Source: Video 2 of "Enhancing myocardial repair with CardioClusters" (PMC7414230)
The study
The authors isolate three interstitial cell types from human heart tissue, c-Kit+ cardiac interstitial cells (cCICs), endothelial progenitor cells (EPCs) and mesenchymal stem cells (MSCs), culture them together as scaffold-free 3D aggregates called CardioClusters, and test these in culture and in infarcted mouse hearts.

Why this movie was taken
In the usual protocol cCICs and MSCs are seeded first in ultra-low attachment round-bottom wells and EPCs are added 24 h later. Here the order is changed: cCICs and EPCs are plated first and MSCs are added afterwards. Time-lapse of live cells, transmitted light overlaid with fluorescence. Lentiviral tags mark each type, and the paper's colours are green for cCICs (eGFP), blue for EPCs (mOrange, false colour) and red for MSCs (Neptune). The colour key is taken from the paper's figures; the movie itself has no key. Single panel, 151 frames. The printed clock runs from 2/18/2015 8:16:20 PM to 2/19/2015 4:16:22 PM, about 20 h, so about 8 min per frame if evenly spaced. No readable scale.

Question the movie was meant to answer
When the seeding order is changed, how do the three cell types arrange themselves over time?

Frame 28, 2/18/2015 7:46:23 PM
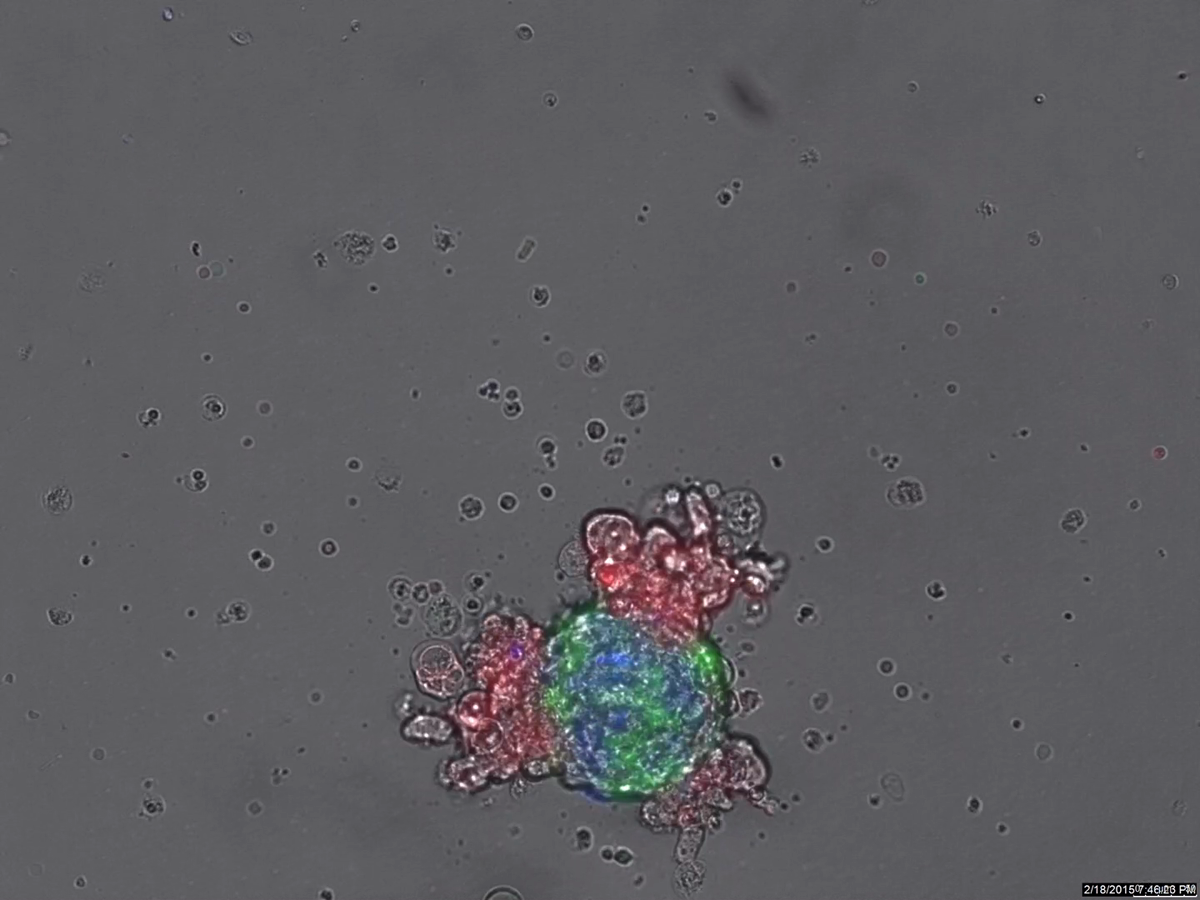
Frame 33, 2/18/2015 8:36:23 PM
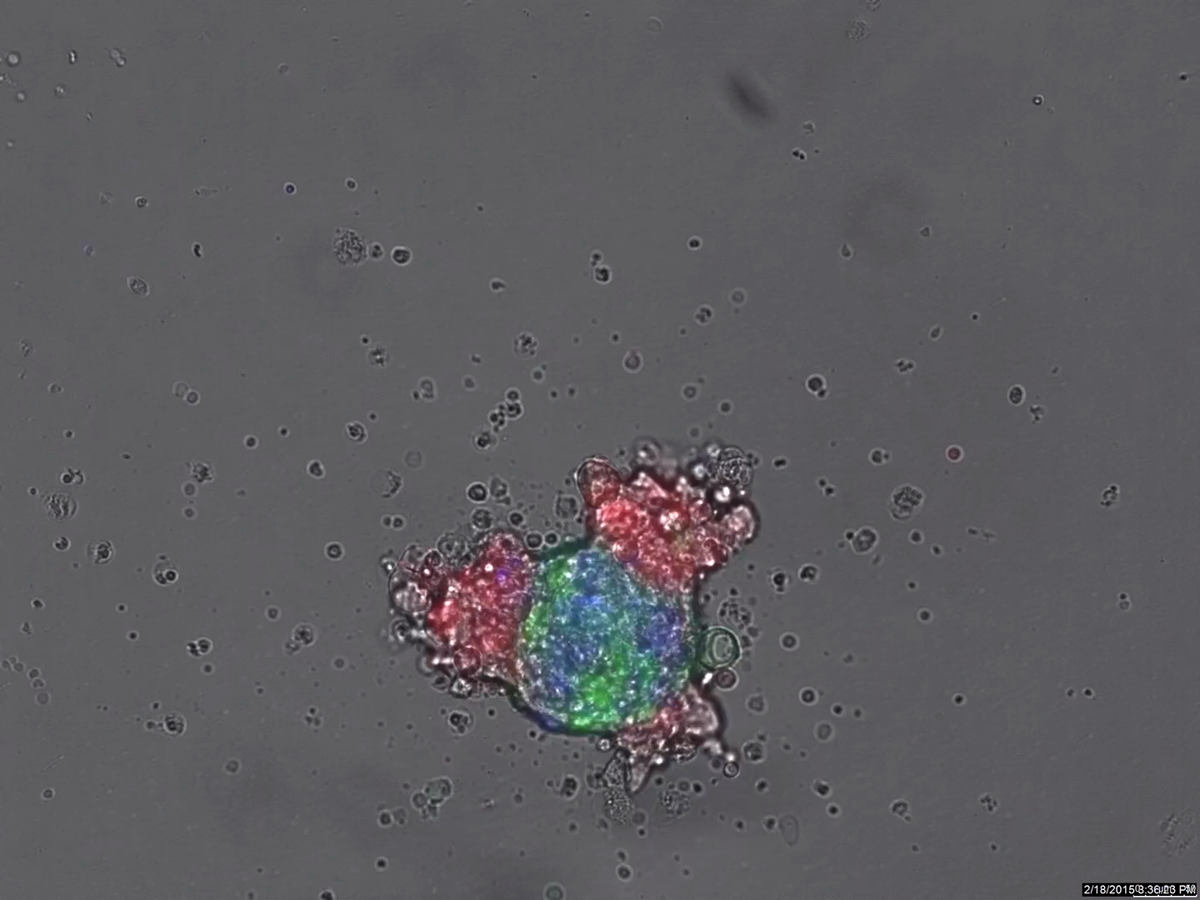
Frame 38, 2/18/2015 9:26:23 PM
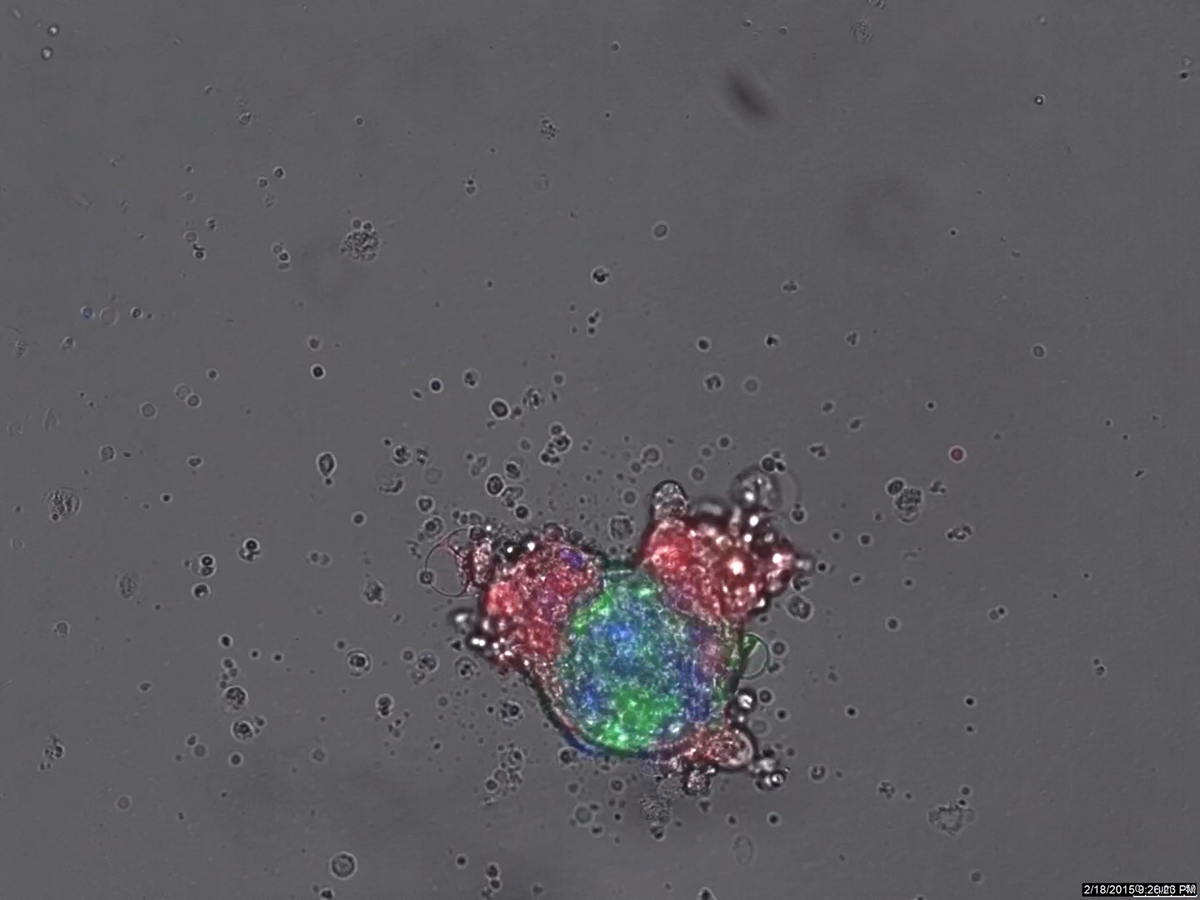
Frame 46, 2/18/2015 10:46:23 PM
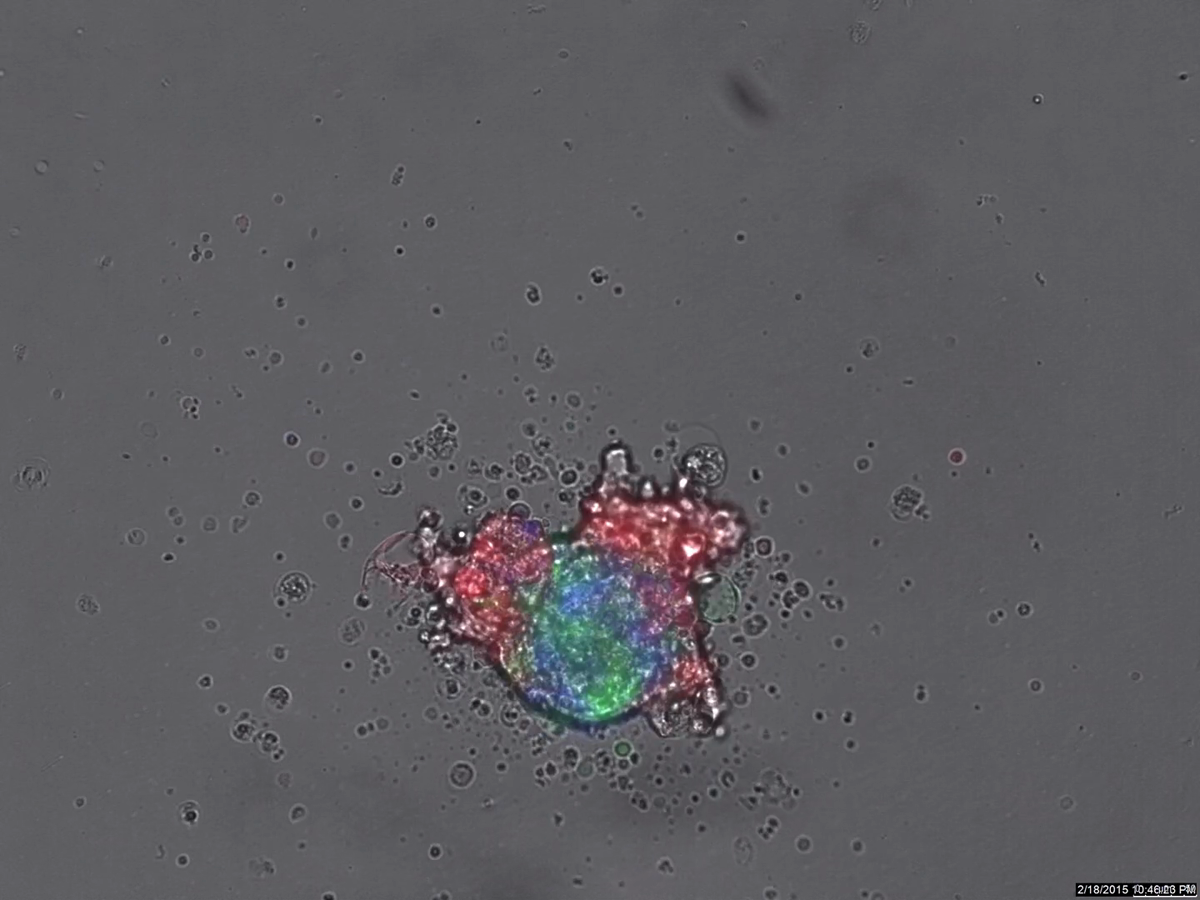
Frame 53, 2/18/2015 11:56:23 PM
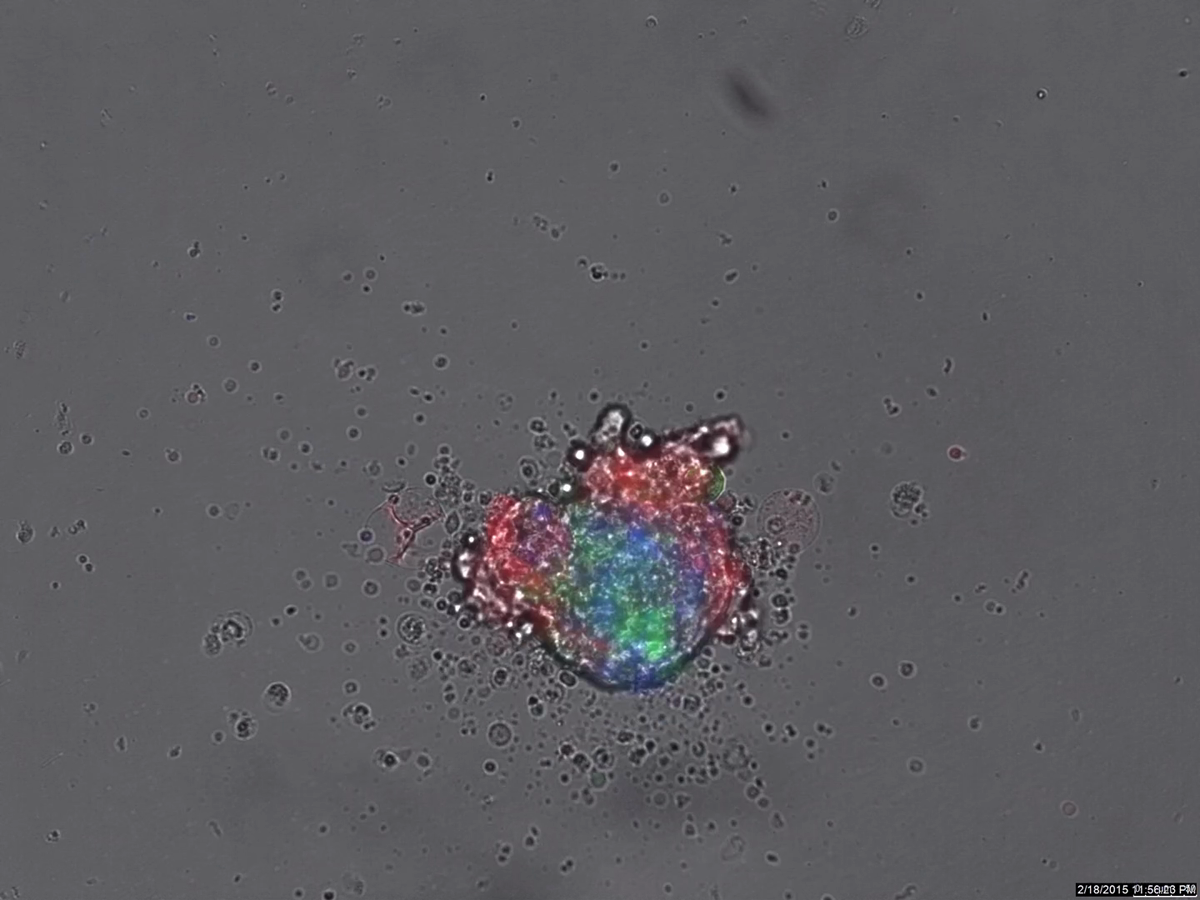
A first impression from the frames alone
MSC lobes stay sharply demarcated for hours, then the border dissolves over roughly two hours, like a delayed wetting or mixing switch. Seen: Neptune-positive lobes are firmly attached and turn with the founders from early on, yet the border stays sharp through about frame 61. Between about frames 61 and 73 Neptune becomes interspersed across much of the face, and the last lobe is absorbed later. Known: tissue spreading depends on the balance between cohesion within each tissue and adhesion between them. Inference: a long plateau followed by a faster change suggests that MSC-founder adhesion or tissue fluidity changes with time, for example through delayed cadherin or matrix expression, rather than slow viscous spreading at a constant rate. Rolling of the mass could make the change look more abrupt than it is.

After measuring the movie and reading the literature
Added stem-cell lobes stay distinct, then blend
In the one cluster filmed, stem cells added to a ready-made cell ball stayed as distinct lobes for about ten hours and then blended in, fastest over about two hours but continuing for half a day, and the film cannot show whether the cells themselves changed.

What cannot be tested comes first: there is one cluster with this seeding order, no 3D imaging and no perturbation, so the cause of any change in mixing is unknown.

Seen. Mesenchymal cells dropped onto a ready-made ball of cardiac interstitial and endothelial progenitor cells gather within a few hours into red lobes and stay visibly distinct. Normalised red-blue contrast is 0.92-0.97 from hour 4 to 10 and 0.74 by hour 13, its fastest two-hour loss in the film. Focus was steady in the cluster. So the delay and the quick-looking change are real in the image, in 1 of 1 cluster.

The plateau is less solid than it looks. While contrast is flat, the red cells spread: the founder face is progressively covered, lobes merge, and the interface lengthens. Scrambling real frames by ever larger distances barely alters the contrast until displacement is large, so slow mixing could go unseen for hours. The switch is also less abrupt than claimed: 39% of the total loss lies in the window, other measures break at 13 to 19 hours, and red and founder centres separate again at hour 14-15 before merging towards hour 25.

Some results oppose the gradual reading. A steady scramble does not reproduce so steep a fall, though it lacks depth overlap. The contrast stays low after hour 13 while the centroid distance rebounds. Rolling, the first reader's caveat and my first suspect, fails as the main cause: the largest rolls lie nearby, but roll does not predict loss over 126 transitions (rho -0.01), and a model needs about 45 degrees or more, well beyond the tracked net roll.

Video 1 gives one cluster with the usual order. Late endothelial progenitors hold contrast for about seven hours and lose it by twelve, with a focus change overlapping part of the fall. That permits, without showing, a waiting time common to freshly added cells.

The paper reports MSC cores as the end state, invokes hypoxia, and says EPCs cluster first and then envelop; I found no kinetics. Supplementary Fig. 2 was not available. The nearest paper opened shows fibroblasts entering preformed tumour spheroids over two days; what is left here is hour-scale timing in one cardiac cluster.

Verdict: a real delay before visible mixing, an overstated switch, and a mechanism this film cannot decide. Gradual incorporation is most likely (about 45%); a timed adhesion or fluidity change remains possible (about 20%).

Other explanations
1. Timed change in MSC-founder adhesion, matrix or fluidity (first reader), about 20%. For: the fast fall exceeds the synthetic steady mixing and does not reverse. Against: spreading goes on during the wait; later breaks at 13-19 h in other measures; mechanism untested. 
2. General recovery of freshly detached cells before they can mix, about 18%. For: 7-12 h scale in one cluster each with late MSCs and late EPCs. Against: the cells already cohere within a few hours; untested. 
3. Rolling as the main cause, about 7%. For: the two largest texture shifts after h4 (14 px, about 14 degrees) fall at transitions 69-70 and 73-74; two-hour windows with more roll lose more contrast (rho -0.59, overlapping windows, so no valid p). Against: frame by frame, roll does not predict loss (rho -0.01, n = 126); of 10 rolls of 8 px or more only 3 had a drop over 0.01; the largest single drop (71-72) had a 4.5 px roll; 11% of windows rolled as much; an opaque roll does not lower contrast, and a transparent model needs about 45 degrees or more while net tracked roll is about 20 degrees or less per 100 min. Rolling may explain the centroid dip, not the lasting loss. 
4. Focus, gain or fading, about 4%: against, checks. 
5. Death of MSCs or transfer of label and debris, about 6%: not tested; debris is abundant and displayed red falls modestly.

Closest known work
PMC13684131 (opened by passages), nearest: fibroblasts added to preformed tumour spheroids first surround them and within two days reach the core, mix, form a shell or remain as dumbbells, depending on cohesion, EMT state and order. Same: late stromal cells entering a preformed aggregate. Left as new: an hour-by-hour course in one cardiac cluster; cell types. 
PMC7414230 (opened, source): end state and the EPC two-step sequence; no kinetics found. 
PMC7387529 (opened in part): like-with-like spheroid fusion departs from the liquid-drop model and matrix remodelling is suggested; no two-lineage mixing in the part read. 
PMC6315484 (opened by passages): co-seeded MSC-endothelial spheroids, endothelial foci within 4 h, then networks; not sequential. 
PMC5595299 (passages): epithelial seam removal in stromal spheroid fusion; distant. 
PMC5929561 (abstract only): cardiac spheroid fusion. Searches match titles and abstracts, so absence of a report of the delay is weak evidence.

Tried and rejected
Rolling as the main cause, which I first favoured: frame-by-frame roll does not predict contrast loss and the model needs a larger roll than tracked. My argument that the centroid rebound shows mixing 'undone': normalised contrast does not rebound, so the rebound is only partial evidence. Mask solidity and circularity: too noisy. Min-subtracted and unnormalised contrasts: biased by fading and overlap, replaced. Focus step suggested by debris in a check: not supported at full resolution. The scramble test is 2D and lacks depth blending, so its slow fall is not a firm bound. A check returned no output.

